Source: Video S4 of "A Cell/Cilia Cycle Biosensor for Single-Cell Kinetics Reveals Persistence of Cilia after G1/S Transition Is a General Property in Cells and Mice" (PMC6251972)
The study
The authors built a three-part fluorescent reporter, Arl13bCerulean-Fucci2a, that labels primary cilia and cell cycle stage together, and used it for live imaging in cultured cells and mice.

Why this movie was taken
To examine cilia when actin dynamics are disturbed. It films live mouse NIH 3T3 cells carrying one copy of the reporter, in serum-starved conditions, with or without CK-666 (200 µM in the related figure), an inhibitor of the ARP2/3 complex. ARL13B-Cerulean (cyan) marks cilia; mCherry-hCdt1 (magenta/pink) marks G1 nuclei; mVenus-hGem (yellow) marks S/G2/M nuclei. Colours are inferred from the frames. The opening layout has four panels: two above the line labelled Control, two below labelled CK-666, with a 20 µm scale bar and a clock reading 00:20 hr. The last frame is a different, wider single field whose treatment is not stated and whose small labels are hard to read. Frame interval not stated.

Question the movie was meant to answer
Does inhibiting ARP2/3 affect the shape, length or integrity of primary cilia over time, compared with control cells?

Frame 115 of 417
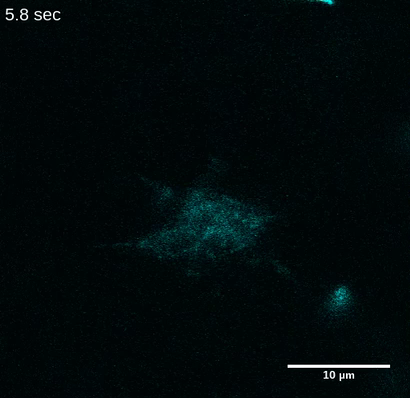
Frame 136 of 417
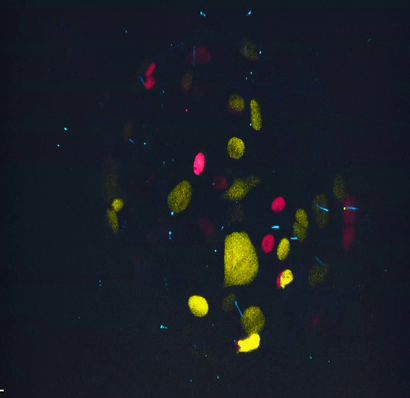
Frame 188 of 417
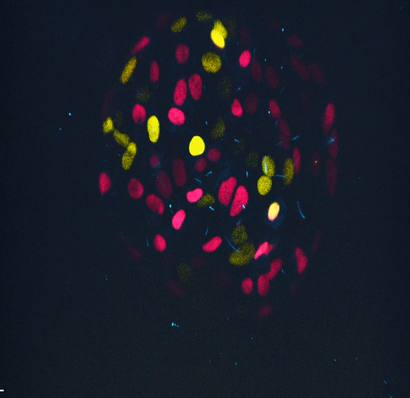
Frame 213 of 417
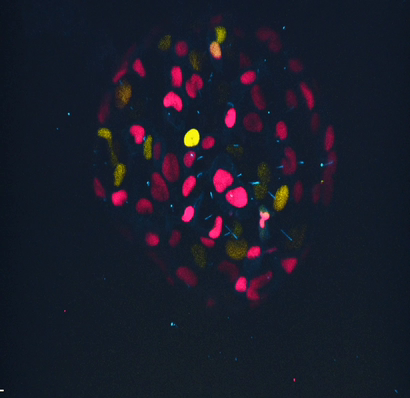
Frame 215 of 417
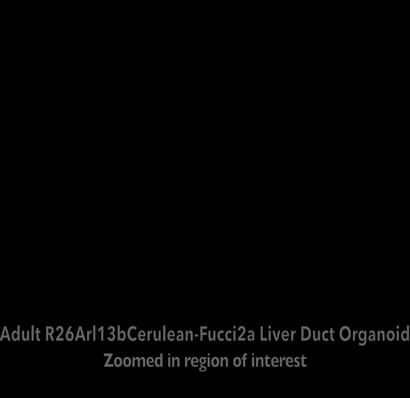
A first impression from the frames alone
Organoid seems to swell, then contract sharply, then slowly re-expand, rather than only shifting focus. Seen: matching landmarks change their lateral spacing, which refocusing alone should not do. Measured roughly on the contact sheets, the distance between the intense hGem nucleus and the oval double-positive nucleus increases from frame 337 to 345, falls to about 0.7 of its previous value between frames 357 and 369, then creeps up to frame 417. The wide view shows the same drop between frames 155 and 167, when the outline of nuclei also narrows and many more nuclei become visible. The V of ARL13B rods also moves away from the oval nucleus and then back toward it, though it keeps approaching afterwards. Established: fluid-filled epithelial cysts can inflate by secretion and collapse when they leak. Inference: a swelling, leak and re-inflation cycle would explain the early dispersal and dimming of nuclei and their later crowding, which the notes put down mainly to focus or drift. It also means the cells were mechanically stretched and released while their cycle phase was changing. The identity of the intense nucleus at the earliest time is inferred from its hollow hCdt1 profile.

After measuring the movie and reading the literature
Liver duct organoid shrinks sharply, then partly recovers
One hollow liver duct organoid narrowed by about a quarter within three hours, mostly in a 40-minute burst, then changed by only a few percent, while its apparent earlier swelling was shared by debris across the field and was probably not growth of the organoid.

Bile duct organoids are hollow epithelial balls that secrete fluid inward. The question was whether this one swelled, collapsed and re-inflated, or whether the view merely refocused. The decisive tests for fluid loss, a luminal dye or the original 3D stacks, are unavailable, and there is one organoid, so cause and volume remain untested.

The same recording opens Video S8, with correct proportions and a 20-minute clock. Spacing between nuclei rises 10% in 80 minutes, holds to 160, falls to 0.77 of its peak by 340, and later changes by a few percent. The method recovers known scalings exactly.

The collapse is real. Between 280 and 340 minutes 36 of 36 tracked nuclei move nearer the centre and both axes shrink alike, which simulated rotation does not produce. Particles outside barely move, 7 pixels against 74 predicted, and nuclear area is 0.97 rather than 0.68. Two cautions: particle depth is unknown, and some particles below the cyst moved toward it earlier, at 160-280 minutes, which could be gel recoil or mislinking.

A second drop, which the first reader did not list, takes 59 of 66 nuclei inward in one step at 540-560 minutes, while particles stay put. Nuclear area fell slightly too, to 0.95, so it is less secure.

The re-expansions are weaker than first thought. At 340-540 minutes 15 of 21 nuclei move outward and the interval touches no change; at 560-700 minutes 36 of 47 do, but outside particles also spread by 1%. The slow late decline is unequal between axes and is not claimed.

The early swelling does not pass as organoid growth. All 24 nuclei spread, but so does debris far outside, by 9.0% against 10.3%, uniformly across the field rather than fading with distance. Settling or axial drift of the sample in a rendered volume, or gel expansion, explains this better; which one is not shown.

A leak followed by partial refilling is the favoured cause, at about 55%. Active contraction and reduced secretion in diluted medium remain open.

The passages and figures examined in the source paper concern cilia and cell cycle, not organoid size. Sudden collapse and regrowth is already described in cholangiocarcinoma and mouse pancreas organoids. What is left is one further example, in normal mouse bile duct, and a caution: nuclei crowd and brighten in both reporters during the collapse, so brightness there should not be read directly as cell-cycle change.

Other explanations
Focus, tilt or rotation alone for the collapse (about 4%). Against: a simulated 30-degree rotation shortens one axis only (0.90 against 1.00), whereas both axes shrink equally. The late movements are less equal: 700-840 min x 0.951-0.984, y 0.882-0.939, so rotation could contribute there, and external particles were also at 0.974 (0.946-0.997) over 700-940 min; the late decline is therefore not claimed.
Magnification or perspective change for the collapse (about 5%). Against: particles 0.994, nuclear area 0.97. An organoid sinking alone through a perspective view would leave particles still, but should shrink nuclear area. For the 540-560 min drop, nuclear area 0.95 leaves this more open.
Wrong matching (about 3%). Against: unanimous direction over 36 nuclei and recovered controls. Six of 23 nuclei go the other way at 160-280 min, so the slow onset is less certain than the burst.
Active contraction of the wall (about 20%). For: a slow onset before the burst. Against: a ROCK inhibitor is listed in the growth medium. Luminal volume would still have to leave.
Less secretion or net absorption in half-strength medium (about 20%). For: medium is half basal. Against: 16% of width goes in 40 min.
Real swelling at 0-80 min (about 20%). For: 24 of 24 nuclei move out, and gel could yield without recoil. Against: external motion is uniform rather than fading with distance.

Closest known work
Nearest opened: PMC7903752 (Hof et al. 2021; passages). Human cholangiocarcinoma and mouse pancreas organoids inflate, suddenly collapse to about their initial size and expand again ('size oscillation'); small ones, under 400 um, do so more often, and their model uses osmotic influx with rupture. Same: a hollow ductal epithelium, about 200 um here if the zoom bar reads 10 um, with an abrupt fall. Differs: normal adult mouse bile duct, with cilium and cell-cycle reporter, and only slight recovery. Left as new: one further example in that tissue.
PMC12807866 (opened by passages): tight-junction disruption collapses pancreatic organoid lumina. Same: leak can collapse a lumen. Differs: induced, pancreas.
PMC8664257 (abstract only): osmotic inflation-deflation in Hydra spheroids, with stretch linked to Wnt3. Different animal.
PMC9171199 (abstract only): forskolin swells human gallbladder organoids. Supports secretion, not collapse.
PMC8419000 (Tallapragada et al., intestinal inflation-collapse): known from the reference list; could not be opened.

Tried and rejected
Pair ratio of 0.7 from contact sheets: replaced by all-pair spacing, because the main copy is squeezed. Outline width from detected nuclei: too noisy. Automatic correlation tracking of external spots at 0-80 min: gave 1.084 with a wide CI (1.026-1.095, n=9) and mis-linked at least one fast particle (moved 12 px by one track, 65 px by the other); replaced by affine-linked spots chosen by hand and then checked on all automatic spots, though the model parameters came from the hand-chosen set. Nuclear area at 20-80 min (n=6), 160-280 (n=10), 200-340 (n=9, 1.21, CI 0.69-1.33) and 340-540 min (n=12, 1.40, CI 0.93-1.82): too imprecise. Chained growth of 6-7% at 340-540 min is not firmly reproduced by directly tracked nuclei (1.044, CI 1.000-1.108), so the claim was narrowed. Brightness was not read as cell-cycle change. Looked for cell death or division at the second drop; nothing clear by eye.

